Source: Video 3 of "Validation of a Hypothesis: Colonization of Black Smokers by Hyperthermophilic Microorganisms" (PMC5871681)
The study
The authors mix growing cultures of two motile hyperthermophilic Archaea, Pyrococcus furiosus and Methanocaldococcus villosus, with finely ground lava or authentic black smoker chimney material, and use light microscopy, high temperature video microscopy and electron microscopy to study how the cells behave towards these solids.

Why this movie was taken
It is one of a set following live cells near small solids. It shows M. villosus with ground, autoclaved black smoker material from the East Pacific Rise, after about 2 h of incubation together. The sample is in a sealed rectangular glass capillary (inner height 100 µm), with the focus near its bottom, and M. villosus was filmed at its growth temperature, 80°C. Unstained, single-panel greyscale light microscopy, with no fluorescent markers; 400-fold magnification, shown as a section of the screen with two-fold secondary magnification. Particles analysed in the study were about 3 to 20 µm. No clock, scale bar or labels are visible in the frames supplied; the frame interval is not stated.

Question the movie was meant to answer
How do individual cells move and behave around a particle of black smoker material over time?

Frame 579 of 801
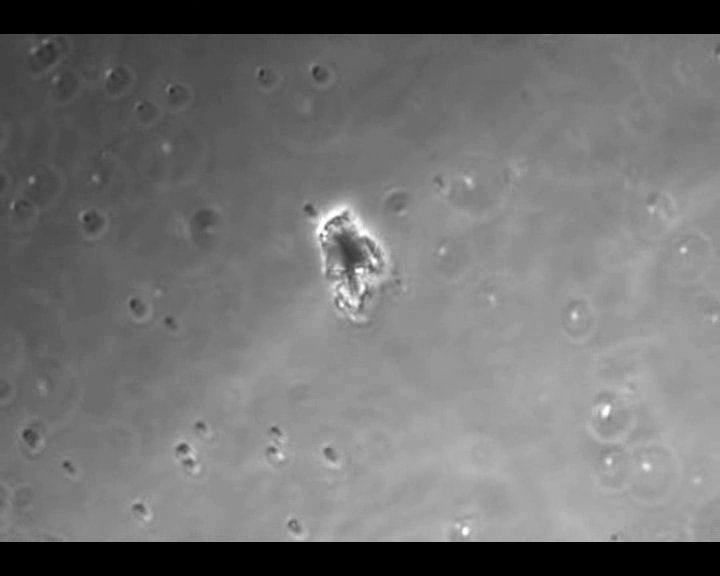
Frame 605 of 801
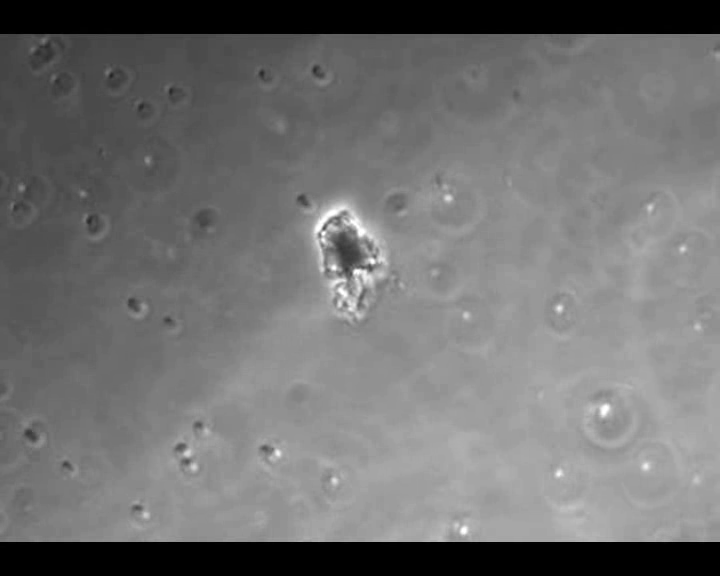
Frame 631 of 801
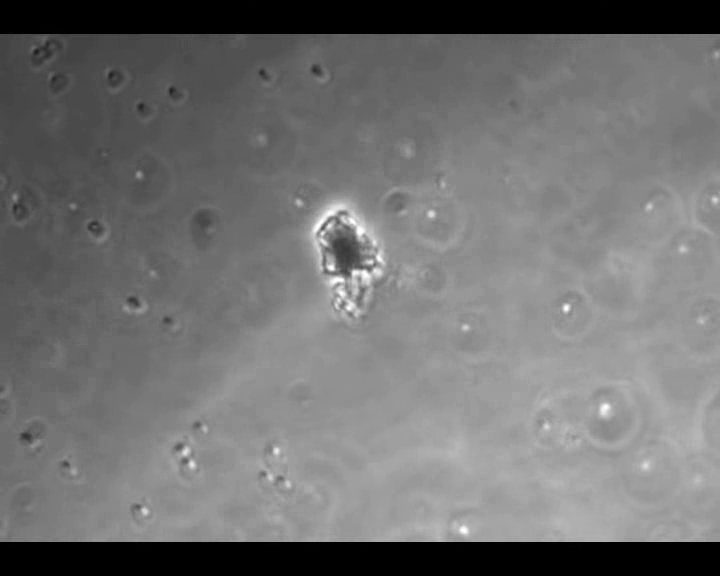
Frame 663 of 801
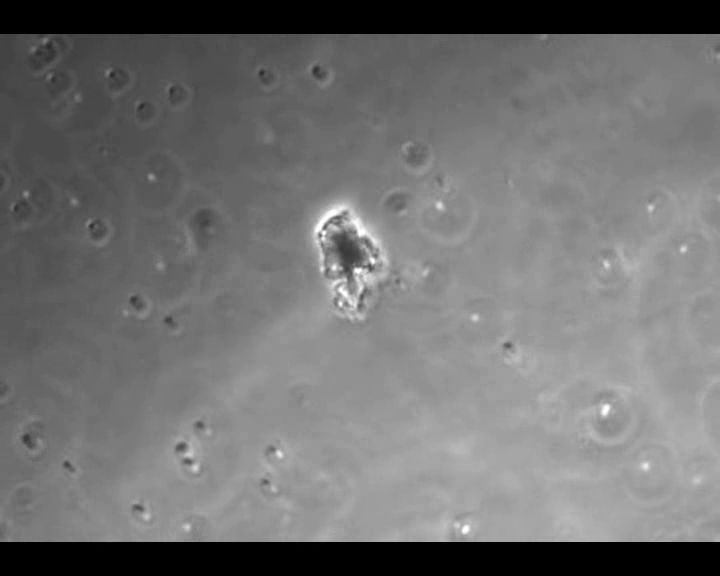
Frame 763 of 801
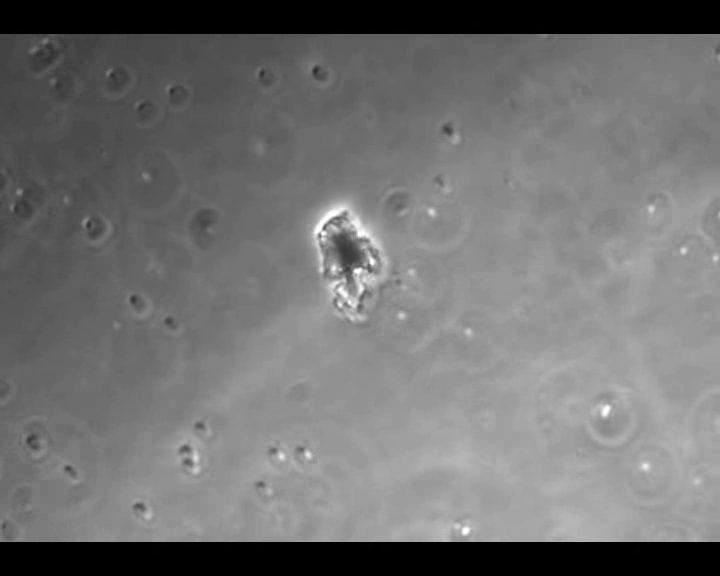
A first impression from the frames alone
A lone settled cell gathers companions late in the movie. Seen: this fixed cell is essentially alone until about frame 500. From about 526 other cells come close. Two or three bodies lie together there by 595-631, one companion below it is present in most samples from about 663 to 801, and another bright-centred cell stands beside it from about 763. The notes report separate hops here but not the net local gain. Inference: this could be an early step of cluster formation around an anchored cell, perhaps through archaella, which are known to make cell contacts in this species. Some companions differ in focus, so they may overlap at different depths, and the current could have delivered them.

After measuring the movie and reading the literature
Passing cells linger beside one stuck cell
One cell stuck to the glass gets company late in the movie, but of the three wandering cells that come close, two move off and the one that stays backs away and hovers about two cell-widths off, much as one other cell hovers over bare glass, so there is no sign that a cluster is forming.

A cell stuck to the floor of the capillary below the rock is almost alone for 500 frames and then has company. That part is right. The mean number of bodies within three cell diameters rises from 0-0.12 to 1.88, and a second detector agrees. Close viewing shows three visitors. X creeps down from over 70 px above, slides past the fixed cell around frames 590-615, then draws off and hovers about 36 px away to the end. Z comes beside X near frame 631 and leaves. Y comes down from out of focus, passes over the fixed cell, meets X, pauses, and is moving out when the movie ends. All three came from outside; none is seen to arise by division.

The proposed meaning, the start of a cluster, is not supported. The test it most needs, dwell times beside many stuck cells against bare glass, could not be done reliably: tracks break up too often. What can be said is that two of three visitors move off, and the one that stays ends farther from the fixed cell than at contact, across a visible gap. One control cell, W, settles over bare glass and stays to the end with no cell touching it. Its jitter is 2.4 px per step, X's is 2.9, and fixed cells show about 1, so X is held no more firmly than W. That is one cell against one. Nor is the gain general: one of ten fixed sites gains more than one neighbour and the mean is about zero; none of 13 sites in four other movies does so.

Against my reading: the gain here is rare, about 1 in 300 random places before allowing for selection; Y slows after meeting the two cells; X and the fixed cell show correlated steps in short windows; and pooled speeds and parking places lean towards other parked cells, in contaminated data. A weak or long-tether contact is therefore not excluded.

Inference: slow surface-scanning cells sometimes pause near the floor, and a few did so here. The source paper describes such scanning, trembling and brief contacts, and binding to attached cells in P. furiosus, without mentioning this floor cell. Archaella joining M. villosus cells are known from EM, and Sulfolobus makes kiss-and-run contacts. Cause and archaella are untested. What is left as new is one anecdote.

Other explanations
(a) Cell-cell attachment or an early cluster through archaella, about 12%. For: close approaches of 3 cells; archaella bundles join M. villosus cells in published EM; X and F1 steps correlate 0.36-0.64 in short windows. Against: that falls to 0.17-0.25 over 645-801 and may be shared focus or stage jitter; the gap opens; 2 of 3 leave; W stays without a touching neighbour. Archaella are invisible here, so untested. (b) Current as the main cause, about 5%: many tracks drift down-left, but one cell near F1 moves right and Y turns up-right; uniform flow does not explain the stops. (c) Overlap at different depths: true briefly (Y over F1, 721-723) but not for most of the episode, as X and Y come to look similar in focus to F1; depth itself was not measured. (d) Division: not seen, 0 of 3. (e) Focus or detection artefact: focus wanders near 429 and 605-650, but two detectors and direct viewing agree.

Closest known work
Nearest: PMC5871681 (opened), the same movie; same: slow scanning and pausing near the floor, transient contacts, binding to attached cells; differs: its cell-on-cell case is P. furiosus on a particle. PMC8383144 (opened): Sulfolobus acidocaldarius at 75 C, kiss-and-run pair contacts (mean about 114 s) and motile cells that stop on meeting neighbours, proposed as early cluster formation; differs in species, adherent crawling and time scale. PMC4187195 (opened): review, archaella cables mediate M. villosus cell-cell and surface contact, citing Bellack 2011 (not opened); static EM. PMC12423643 (opened): surface dwell of bacteria and haloarchaea, no stuck neighbours. PMC3709152 (abstract only): M. villosus 1-2 um cocci adhering to surfaces. Left as new: only the anecdote of three M. villosus visitors to one floor cell.

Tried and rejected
First energy detector marked background rings; dropped. A second failed to recover F1, and two other sites just passed one (largest 1.04), so its results, including those in other movies, are discarded. Parked-site and speed statistics lean towards slowing near other cells but include pieces of the same cells (distances of 10-12 px) and drifting out-of-focus bodies, so weak slowing is neither shown nor excluded. Mean neighbour gain in a check was above random in Video 4 (0.26 against 0.09) and at the single site of Video 6 (0.47 against -0.04), and below it in Videos 2 (0.04 against 0.24) and 5 (-0.26 against -0.01). Automatic tracking of Y through the overlap failed; that part rests on frames seen by eye. No time or length scale is given, so no seconds or micrometres are claimed.

